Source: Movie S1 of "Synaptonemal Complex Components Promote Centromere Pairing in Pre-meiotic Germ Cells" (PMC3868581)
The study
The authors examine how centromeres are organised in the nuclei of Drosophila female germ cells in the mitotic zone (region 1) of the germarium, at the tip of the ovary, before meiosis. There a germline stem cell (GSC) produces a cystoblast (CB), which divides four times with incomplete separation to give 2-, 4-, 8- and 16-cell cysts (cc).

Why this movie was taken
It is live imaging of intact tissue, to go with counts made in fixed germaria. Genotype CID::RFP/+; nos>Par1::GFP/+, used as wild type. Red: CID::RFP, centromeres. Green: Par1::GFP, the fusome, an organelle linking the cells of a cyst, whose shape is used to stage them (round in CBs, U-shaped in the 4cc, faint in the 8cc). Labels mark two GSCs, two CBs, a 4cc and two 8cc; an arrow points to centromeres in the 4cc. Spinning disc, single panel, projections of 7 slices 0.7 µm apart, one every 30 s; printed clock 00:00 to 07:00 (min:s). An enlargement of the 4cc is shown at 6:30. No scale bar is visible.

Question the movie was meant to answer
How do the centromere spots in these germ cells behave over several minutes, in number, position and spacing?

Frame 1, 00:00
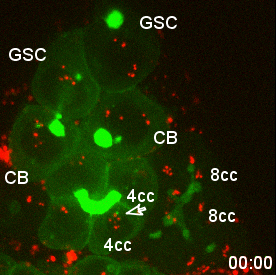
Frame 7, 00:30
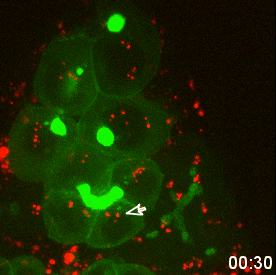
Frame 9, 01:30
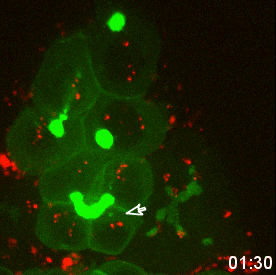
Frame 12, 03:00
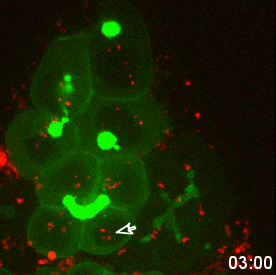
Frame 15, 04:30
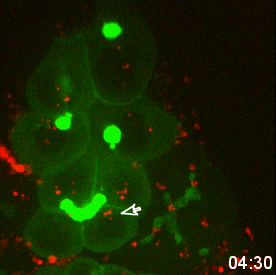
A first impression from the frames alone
Centromere mobility seems to rise along the lineage: near-static, slow one-way, fast reversing. Frames: the tip stem cell keeps two separated CID groups in much the same place relative to its fusome. The left cystoblast's chain shifts slowly over the whole movie. The arrowed 4cc group crosses about a third of its cell between 03:00 and 04:00, and appears to change sides within 30 s at 06:30-07:00. Established: fusome-linked microtubules and dynein turn nuclei in 8-cell cysts (PMC7140621). Inference: mobility may start earlier and rise as the fusome grows, which would increase encounters between homologous centromeres before meiosis. The sample is about one cell per stage, and spots are lost in the tip cell, so this is only a hypothesis.

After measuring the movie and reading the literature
Centromere movement by stage: suggestive, not shown
In one fly ovary tip, centromere spots in the four cells of a single 4-cell cyst took somewhat larger steps than those in two stem cells and two cystoblasts by some measures but not others, there was no stepwise rise from stem cell to cystoblast, and the reported rapid side-switch looks like a second spot group coming into view.

What cannot be tested comes first. This is one germarium with two stem cells (GSCs), two cystoblasts (CBs) and one 4-cell cyst; there is no second movie, no measurable 8cc, and no label for microtubules or the nuclear envelope. A lineage trend and its cause are both out of reach.

The first reader proposed that centromere motion grows from a near-static stem cell, through a slow cystoblast, to a fast, reversing 4cc. Of 15 distinct time points, parts hold. The tip GSC keeps its two CID groups in place to about frame 12. The left CB's chain shifts about 22 px. The arrowed 4cc group leaves the fusome, reaches the far side of its cell and returns.

Two parts fail. The late 'change of sides' is better read as a second group, seen together with the first in 3 of 3 frames (18, 19, 25), before and after the claimed switch. And the tip cell does not stand for stem cells: the other GSC's spots travel 25 px relative to the shared fusome body, against 2.5-20 px for the four 4cc nuclei, and also move with cell drift removed.

A weaker pattern survives. With own-cell drift removed, median spot steps in 4 of 4 4cc nuclei (5.0-6.6 px) exceed those in 4 of 4 GSC/CB nuclei (3.5-4.1 px). With masked, tissue-wide registration, means still split cleanly at three detection thresholds, and medians at two of three. Against this, the stages overlap in the fusome frame and show no order by modal group shift or net displacement. Fusome jitter is 3-6 px per step, registration was poorest in two 4cc cells, and the cyst drifts more than the tissue above it. Tip-cell steps (4.1 px) are no larger than those in the right-hand field (4.4 px), so even a whole-nucleus movement there is not shown. GSC and CB are not consistently ordered. I give about 50% to a real excess in this cyst and 20% to a general graded rise.

Sampling limits all of this: published rotation averages 300 nm/s, which would cross a nucleus between frames, so steps are lower bounds.

The source paper calls centromere movements 'highly dynamic'. Its four figures and three supplements plot counts, pairing and association, not mobility. The nearest opened paper reports fusome- and dynein-driven rotation at the 8-cell stage. The primary study could not be opened. Mobile centromeres are known; the gradient stays a hypothesis.

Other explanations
1. True rise in nuclear rotation beginning before the 8cc (about 20%). For: a check and 29 step sizes; published fusome/dynein-driven rotation at the 8cc. Against: left GSC, measures without order, one cyst.

2. Cell and tissue motion differing between places (about 30% as main cause of the gap). For: the cyst window drifts (-14,13) px against (-4,4) px for the upper tissue; the gap blurs in the fusome frame. Against: gap persists after own-cell correction.

3. Focus loss and false links. Spots enter and leave the 7-slice depth, and shuffled linking already gives 4.7-9.6 px. For: 4cc spots are in changing groups. Against: true order is below shuffled order in 8 of 8 nuclei. Likely contributes.

4. Cell-cycle phase rather than cyst stage. The left GSC and left CB are still joined by a fusome bridge, so the two GSCs may differ in phase. Untested.

5. Undersampling. The reported mean is 300 nm/s, about 9 µm per 30 s; such motion could not be linked, so steps are lower bounds at all stages and fast nuclei may be missed.

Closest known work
Nearest opened: PMC7140621 (review, passages), summarising the same group's 2015 study: nuclei undergo cycles of rotation, centromeres average 300 nm/s, driven by microtubules mainly from the fusome and by dynein with Klaroid/Klarsicht; its table assigns movement to the 8-cell cyst. Same: organism, centromere marker, mobile centromeres in region 1. Differs: the passages give no GSC/CB/4cc comparison. Left as new at most: a possible excess already in the 4cc, seen in one cyst and not in all measures.

The primary 2015 paper (cited in PMC6812850, opened in part) was not found in the open collection. From memory it compared centromere motion across cyst stages; a lead, not tested.

PMC13522668 (passages): centromeres connect chromosomes to the envelope and mediate motion in flies; movements much slower in males. PMC3868550 (passages): germline progenitors escape pairing; no mobility data in the matched passages. PMC3868570 (passages): commentary, no adequate technique to follow pairing live.

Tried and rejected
Group centroid steps as main measure: too sensitive to spots entering and leaving focus. Their p values (Kruskal-Wallis 0.012; tip GSC versus 4cc 0.002): not accepted as evidence of a stage effect, as steps within a cell and cells within a cyst are not independent. Own-cell registration alone: NCC 0.63 in the upper-right 4cc cell, overlaid by text in frame 1 and a box in frame 19; repeated with masking. My earlier statement that motion is shown in every germ cell: withdrawn, since the tip GSC's steps do not exceed the right-hand field or jitter. 8cc: nuclei not outlined, somatic spots mixed in. Absolute speed: no scale bar. Searches for the 2015 and 2022 primary papers failed (guessed id unavailable).

